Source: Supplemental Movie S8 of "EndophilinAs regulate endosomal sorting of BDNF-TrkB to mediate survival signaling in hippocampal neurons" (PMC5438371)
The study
The authors ask whether EndophilinA proteins (A1, A2, A3), known for their role in endocytosis at the plasma membrane, also have a role at endosomes in cells given the growth factor BDNF, which activates TrkB receptors. They use mouse neurons and fibroblasts lacking all three EndophilinAs.

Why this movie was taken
It is one of a set pairing one EndophilinA with one endosomal marker, with or without BDNF; this is the with-BDNF movie, and Movie S7 is its no-BDNF counterpart. Live mouse embryonic fibroblasts from EndophilinA triple knockout mice were co-transfected with EndophilinA3-GFP (green) and Lamp1-RFP (red, marks late endosomes/lysosomes); overlap appears yellow. Cells received BDNF (100 ng/ml, 30 min) before TIRF imaging (100x), which shows signal close to the coverslip. Single merged panel, 29 frames. The legend gives 5 s per frame, but the methods give 10 s intervals over 5 min. No clock or scale bar is visible.

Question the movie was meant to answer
How are EndophilinA3 and Lamp1 signals distributed relative to each other in a BDNF-treated cell, and how do they behave over time?

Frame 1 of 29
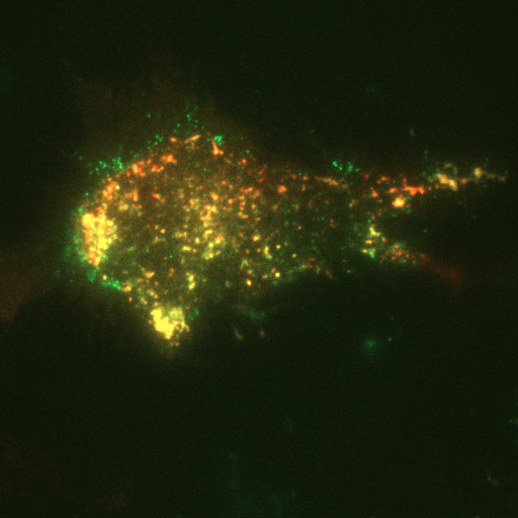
This fibroblast lacks its own EndophilinAs, so the only member it carries is the reintroduced EndophilinA3-GFP, seen beside Lamp1-RFP, a membrane protein of late endosomes and lysosomes. Endophilins bind curved membrane through their BAR domain and, from other work, recruit dynamin and synaptojanin through their SH3 domain to help endocytic vesicles pinch off and uncoat. Internalised receptors such as BDNF-activated TrkB then pass through early and late endosomes toward lysosomes or recycling. The movie probes whether EndophilinA3 also sits on the late compartments, and whether it stays with them as they move.

After 30 min of BDNF, EndophilinA3 already occupies two kinds of site. Much of it coincides with Lamp1, on scattered puncta under the cell body and most strongly in two crowded clusters at the cell margin, where late organelles have gathered close to the coverslip; crowding and near-saturation there make overlap less conclusive than on isolated puncta. Small EndophilinA3 spots without Lamp1 fringe the cell edge, probably plasma-membrane endocytic sites or early carriers. Lamp1 dominates in organelles along one margin and in parts of the two processes, so EndophilinA3 loading varies between organelles. One frame cannot show whether BDNF caused this arrangement; that needs Movie S7.

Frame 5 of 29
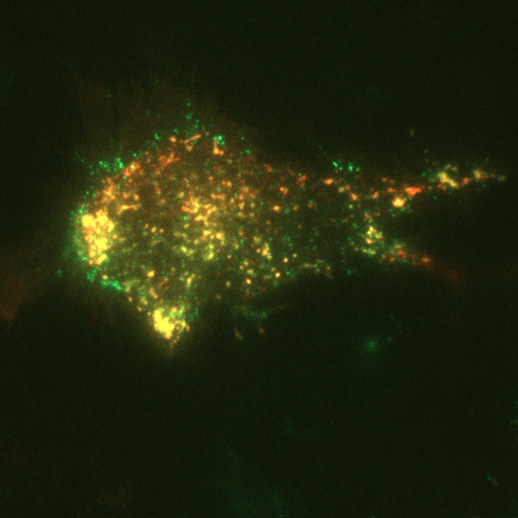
Late endosomes and lysosomes are reshuffling beneath the cell body while their two marginal clusters stay in place. Over these 20-40 s (depending on which frame interval is right), many small interior puncta change neighbours between frames, whereas the organelles packed in the clusters mostly hold position, probably through crowding or tethering. Most of the rearranged puncta still carry both EndophilinA3 and Lamp1, which fits EndophilinA3 staying bound to mobile organelles, although this sampling is too coarse to follow most of them individually. Along the upper margin, Lamp1-rich organelles draw out into a short streak, then look finer and dimmer, consistent with microtubule-based transport, tubulation or movement out of the TIRF field.

Several EndophilinA3 patches without Lamp1 persist at the cell edge. In other cells endophilin typically visits a single endocytic site for only seconds, so these are more likely stable assemblies or repeatedly used sites than single scission events, which qualifies my first reading.

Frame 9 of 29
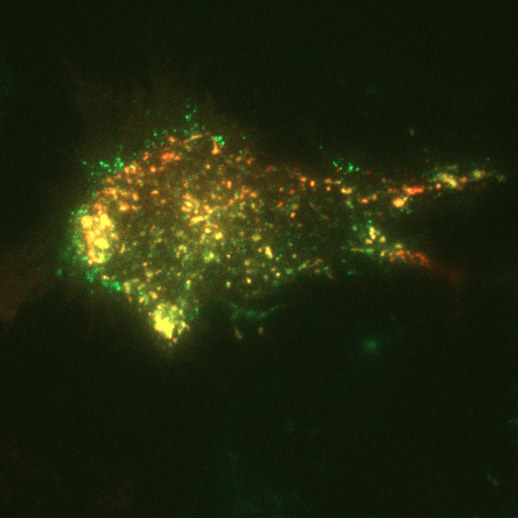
EndophilinA3 stays on individual Lamp1 organelles over several frames, so their association outlasts a chance crossing. Toward the lower side of the cell body, away from the crowded clusters, a few isolated puncta barely move and carry both markers throughout these 20-40 s, and a nearby irregular group tightens into a compact double-positive body. This strengthens the case for EndophilinA3 being on or tightly apposed to late compartments, although TIRF resolution cannot distinguish the two.

Other organelles remain mobile: Lamp1-rich puncta become brighter along the upper margin near the process base, probably by transport or by moving closer to the coverslip. Brief Lamp1-only streaks also appear in the interior; if the channels were captured sequentially, rapid movement alone could separate the two signals. Along the upper margin, the Lamp1-rich organelles that had drawn into a streak gather again into a loose group, so that shape was transient. A separate short rod at the cell's top edge has kept its place and shape since frame 1, as a lasting tubule or a fixed row of organelles would. Edge patches of EndophilinA3 also persist, supporting stable or reused sites.

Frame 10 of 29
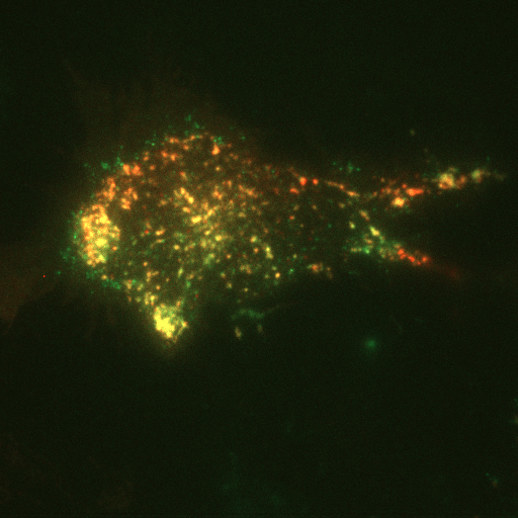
Late organelles are far more rearranged than in any earlier interval, with both markers changing as much as they normally do over about eight frames. The paired no-BDNF movie jumps at the same frame number, so imaging probably paused here; this is not good evidence for a burst of transport. Puncta carrying mostly Lamp1 with some EndophilinA3 now form a thin row pointing toward the fork, probably along a shared microtubule track, although a stretched tubule would look similar. The compact double-positive body and several isolated puncta still hold their places with both markers. One bright punctum among them has gone, losing both signals together, as expected if the two were on one organelle that left.

The larger marginal cluster resolves into many small puncta, most with both markers, supporting a crowd of separate organelles. EndophilinA3 edge patches lose about half their contrast around the whole margin, against about a fifth for double-positive puncta. EndophilinA3 also drops at this frame in the no-BDNF movie, so a changed imaging depth or bleaching is likelier than coordinated release. Many remaining patches keep their former sites.

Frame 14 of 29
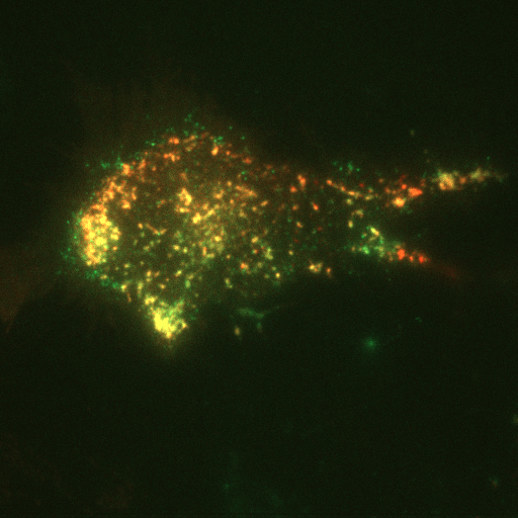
Some late organelles lengthen and others gather, and many keep EndophilinA3 as they do so. In the interior beside the larger marginal cluster, slender bodies carrying both markers appear; one holds nearly the same position over two consecutive frames, then gives way to a short rod nearby. That persistence favours tubules or organelles aligned on a track over motion blur, and EndophilinA3 along them would suit a curvature-binding protein, though nothing shows that it shapes them. Nearer the cell centre, an elongated double-positive group becomes a compact, lobed cluster, probably by clustering, since fusion cannot be resolved.

The row at the upper process base persists as a nearly continuous line, making a stretched tubule more plausible, while Lamp1-rich puncta beside it shift position. Lower in the cell, isolated double-positive puncta still stay put. EndophilinA3 edge spots keep their sites but regain only about a fifth of the contrast lost at frame 10. Their fixed positions support stable or reused membrane sites, whereas the incomplete recovery means a focus change need not be the whole cause; bleaching may contribute.

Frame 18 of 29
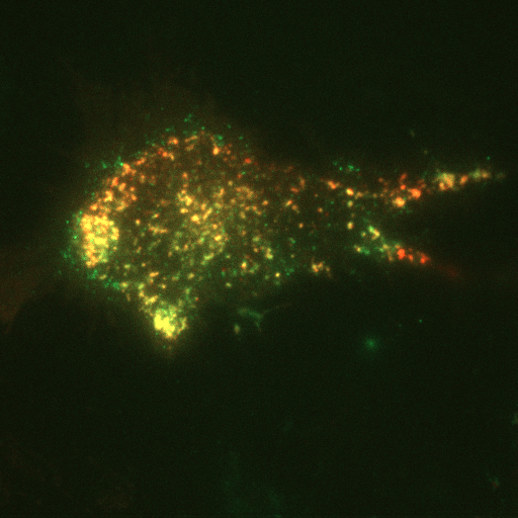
Late organelles are regrouping without losing EndophilinA3. Near the cell centre, the compact, lobed cluster carrying both markers holds together for most of this interval, then loosens into neighbouring puncta that still carry both. This supports reversible clustering rather than fusion into one compartment.

The row at the upper process base breaks into separate puncta, briefly looks linear again, then ends as discrete spots. I had leaned toward a stretched tubule, but separate organelles moving along a shared track, probably a microtubule, now fit better; repeated tubule breakage cannot be excluded.

Between the cell body and the fork, Lamp1-rich puncta change position or vanish between frames, probably by fast transport or by leaving the TIRF field. By contrast, isolated double-positive puncta near the lower margin stay put, as do both marginal clusters, so mobility differs between organelles in the same cell. EndophilinA3 edge patches also persist, with no visible transfer onto Lamp1 organelles.

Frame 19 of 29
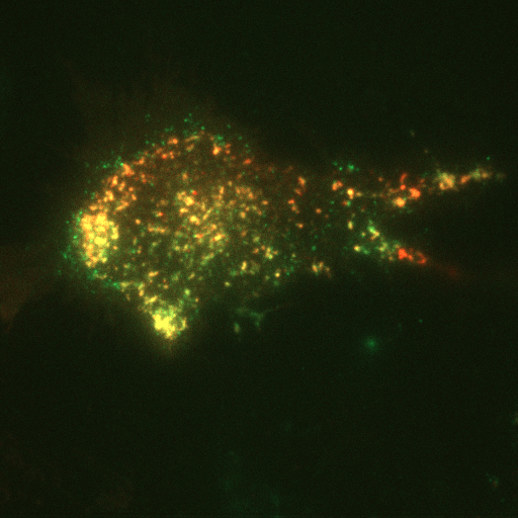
Most late organelles keep their positions over this single interval, while a few move or change shape. In the interior, small Lamp1-rich spots appear beside double-positive organelles, and some have EndophilinA3 immediately next to them rather than on top. A punctum with both markers near the upper process base likewise becomes a side-by-side pair. These offsets could come from an organelle moving between channel exposures, if capture was sequential, so they are weak evidence that EndophilinA3 detached; separate membrane domains or neighbouring organelles remain possible.

In the lower process, two discrete Lamp1-rich bodies become a more continuous, curved structure with little EndophilinA3, probably by stretching or sliding together. Lamp1 organelles can therefore change shape without obvious EndophilinA3 enrichment. At the upper process base, an elongated body becomes compact and lobed, and the row stays broken into separate puncta. Stationary double-positive puncta near the lower margin, both marginal clusters and EndophilinA3 edge patches persist.

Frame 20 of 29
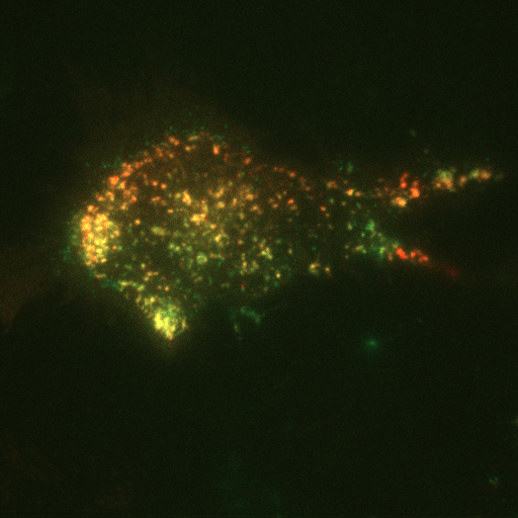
Late organelles are again rearranged across much of the cell, by about as much as over eight or nine ordinary frames. As at frame 10, the no-BDNF movie jumps at the same frame number, so imaging probably paused and these changes need not be sudden. Lamp1-rich puncta now form a short row along the upper margin leading toward the processes, probably organelles on a shared track, although a shift in imaging depth could also have revealed them. In the interior, a short row carrying both markers is replaced by a blurrier, elongated body richer in EndophilinA3, and a small ring-like EndophilinA3-rich body is present nearby. The ring could be EndophilinA3 around an enlarged organelle or several adjacent puncta.

EndophilinA3 edge patches dim around the whole margin for a second time; because this again coincides with the apparent pause, changed imaging depth or bleaching is likelier than coordinated release. In the lower process, the curved Lamp1 structure looks beaded again, so apposed organelles now fit better than stretching. One isolated double-positive punctum near the lower margin stays bright, while another loses both markers together, as expected if they share an organelle.

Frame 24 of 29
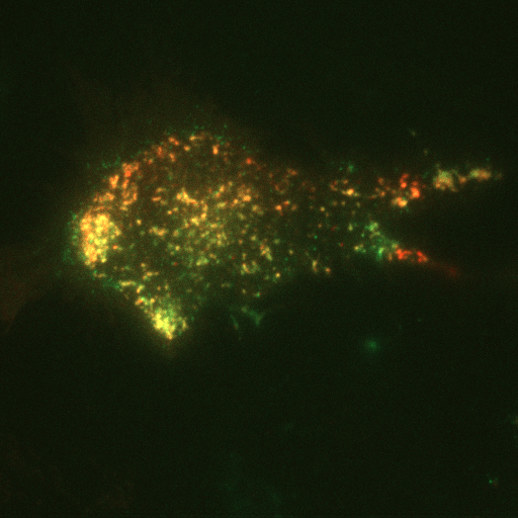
Late organelles keep exchanging neighbours while many retain EndophilinA3, and the newest arrangements prove short-lived. The Lamp1-rich row leading toward the processes thins over successive frames and is largely gone, leaving scattered puncta and a faint curved group, as expected if organelles on a shared track disperse or leave the TIRF field. The ring-like EndophilinA3-rich body lasts one more frame, then gives way to small puncta, so a chance ring of neighbours now seems likelier than a coat around one enlarged organelle.

The elongated EndophilinA3-rich body nearby stays in place and regains a clearer Lamp1 contribution, arguing against lasting separation of the two markers. Beside the larger cluster, Lamp1-rich puncta align into short rods and a curved chain, probably by clustering or elongation.

EndophilinA3 edge patches stay dim at their former sites, with no measurable recovery over these four intervals. A brief loss of focus would be expected to reverse, so a lasting depth change or bleaching fits better; the sites themselves remain occupied. The bright double-positive punctum near the lower margin holds still, and Lamp1 bodies in the lower process remain EndophilinA3-poor.

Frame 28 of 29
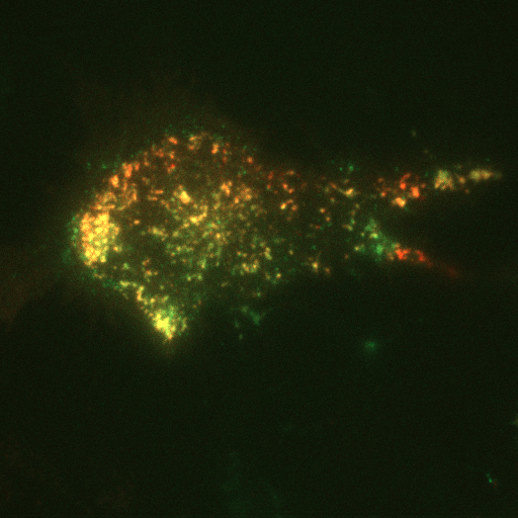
Late organelles keep regrouping, and EndophilinA3 goes with them. In the interior, an elongated double-positive group draws into a compact bright body within one interval and stays compact for the next three frames. That suggests lasting docking or clustering, though fusion cannot be excluded. Just below it, a hooked group that already carried both markers parts into two bodies, then rejoins as a short curved chain over the last two frames. Such parting and rejoining fits separate organelles better than one permanent tubule. Along the margin between the two clusters, double-positive puncta link into a more continuous, wavy chain.

Mobility still depends on place. Many Lamp1-rich organelles along the upper margin barely move, while those near the process base change position and number between frames, probably by transport or by entering and leaving the TIRF field. Both marginal clusters hold.

The stationary double-positive punctum near the lower margin dims in both markers in the latest frame, so a small focus change is likelier than EndophilinA3 release. Lamp1 bodies in the lower process remain EndophilinA3-poor, so Lamp1 identity alone does not ensure strong EndophilinA3 association.

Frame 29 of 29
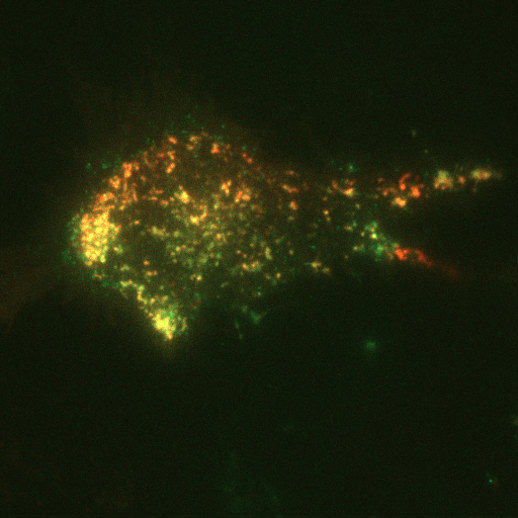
Late organelles make one last small rearrangement, and EndophilinA3 stays with most of them. The compact interior body remains in place with both markers but looks more lobed, which favours docked organelles over the fusion I had left open. Below it, the curved chain keeps its place as a bright punctum with a thinner hook, so it changed little. Near the process base, puncta regroup into a short Lamp1-rich streak and a single spot within one interval, while both marginal clusters and isolated double-positive puncta near the lower margin stay put.

Across the movie, about two thirds of Lamp1 puncta have an EndophilinA3 peak on them, against about one in sixteen expected by chance, and the two signals tend to change together from frame to frame. Yet Lamp1 bodies in the lower process stay EndophilinA3-poor and EndophilinA3 edge patches lack Lamp1. The association is therefore lasting but selective. In the no-BDNF counterpart, only about 11-20% of Lamp1 puncta carry EndophilinA3, which fits BDNF promoting the association, but one cell per condition cannot separate treatment from cell-to-cell variation.

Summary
EndophilinA3, a curvature-binding BAR-domain protein, occupies two kinds of site in this BDNF-treated fibroblast: Lamp1-positive late endosomes and lysosomes, and small patches without Lamp1 at the cell edge. At the start (frame 1), many scattered organelles and two crowded marginal clusters already carry both markers. The movie runs in three blocks (frames 1-9, 10-19 and 20-29). At each join, both markers change as much as over eight or nine ordinary frames, and the no-BDNF movie breaks at the same frames, so imaging probably paused and elapsed times across joins are unknown. Within each block, frames are 5 or 10 s apart. By frame 10 a row of organelles lies at the upper process base, probably along a microtubule. By frame 18 it is discrete puncta and a central cluster has loosened, favouring reversible grouping over fusion. In frames 20-24 a short Lamp1-rich row and a ring-like group disperse. Through frame 29, both clusters hold, regrouping continues, and Lamp1 bodies in the lower process remain EndophilinA3-poor. Edge patches lose contrast in two steps, at frames 10 and 20, recover partly after the first and not after the second; bleaching or a changed imaging depth is the likeliest cause.

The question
The movie answers the distribution part well. About 65-70% of Lamp1 puncta have an EndophilinA3 peak on them, against 5-7% by chance, and frame-to-frame changes in the two signals correlate (about 0.6, against 0 for a shifted control). One isolated double-positive punctum near the lower margin stays in place through all 29 frames, and two others lose both markers together at a join; these are better evidence than the crowded, partly saturated clusters. Exceptions are Lamp1 bodies in the lower process with little EndophilinA3, and edge patches with the reverse. TIRF cannot separate membrane binding from close apposition, and overexpression could broaden the overlap.

In the no-BDNF Lamp1 movie (S7), only 11-20% of Lamp1 puncta carry EndophilinA3, and most EndophilinA3 is in separate spots. Its Lamp1 spots show almost no EndophilinA3 signal, so the fluorophores do not inevitably bleed into each other. This contrast fits BDNF promoting the association. However, with Rab7 as the marker, the overlap is high both without BDNF (S5, about 80%) and with it (S6, about 73%). With one cell per condition, cell-to-cell variation or expression level could explain the difference; counts over many cells are needed.

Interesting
1. EndophilinA3 loading varies by region. Relative to Lamp1, EndophilinA3 on puncta about doubles from the upper margin to the lower cell body, and the outer lower process is Lamp1-rich beside an EndophilinA3-rich base. The diffuse signal has a parallel though weaker gradient, so depth or out-of-focus light may contribute. Organelle maturity or membrane composition could control recruitment; endophilin binds the ESCRT-linked proteins ALIX and Tsg101 and is found on LAMP1-positive late endosomes when INPP4A and B are depleted (PMC7319585). I am confident of the pattern, not the cause. Adding Rab7, a pH sensor and phosphoinositide probes would test it.

2. Mobility depends on place: the marginal clusters persist, interior organelles regroup, and those at the process base turn over fastest. Clusters may be tethered at adhesions or trapped by crowding. I am fairly confident of the difference. Faster simultaneous two-channel imaging, with microtubule and adhesion markers and nocodazole, would test this.

3. EndophilinA3 patches persist at the same edge sites for tens of seconds, whereas in other resting cells endophilin priming clusters last 5-15 s (PMC7319585). They may be reused endocytic sites, patches stabilised by receptor signalling, or overexpression assemblies; confidence is moderate because contrast falls at each join. Endogenously tagged EndophilinA3 imaged with clathrin and dynamin, with FRAP, would distinguish these.

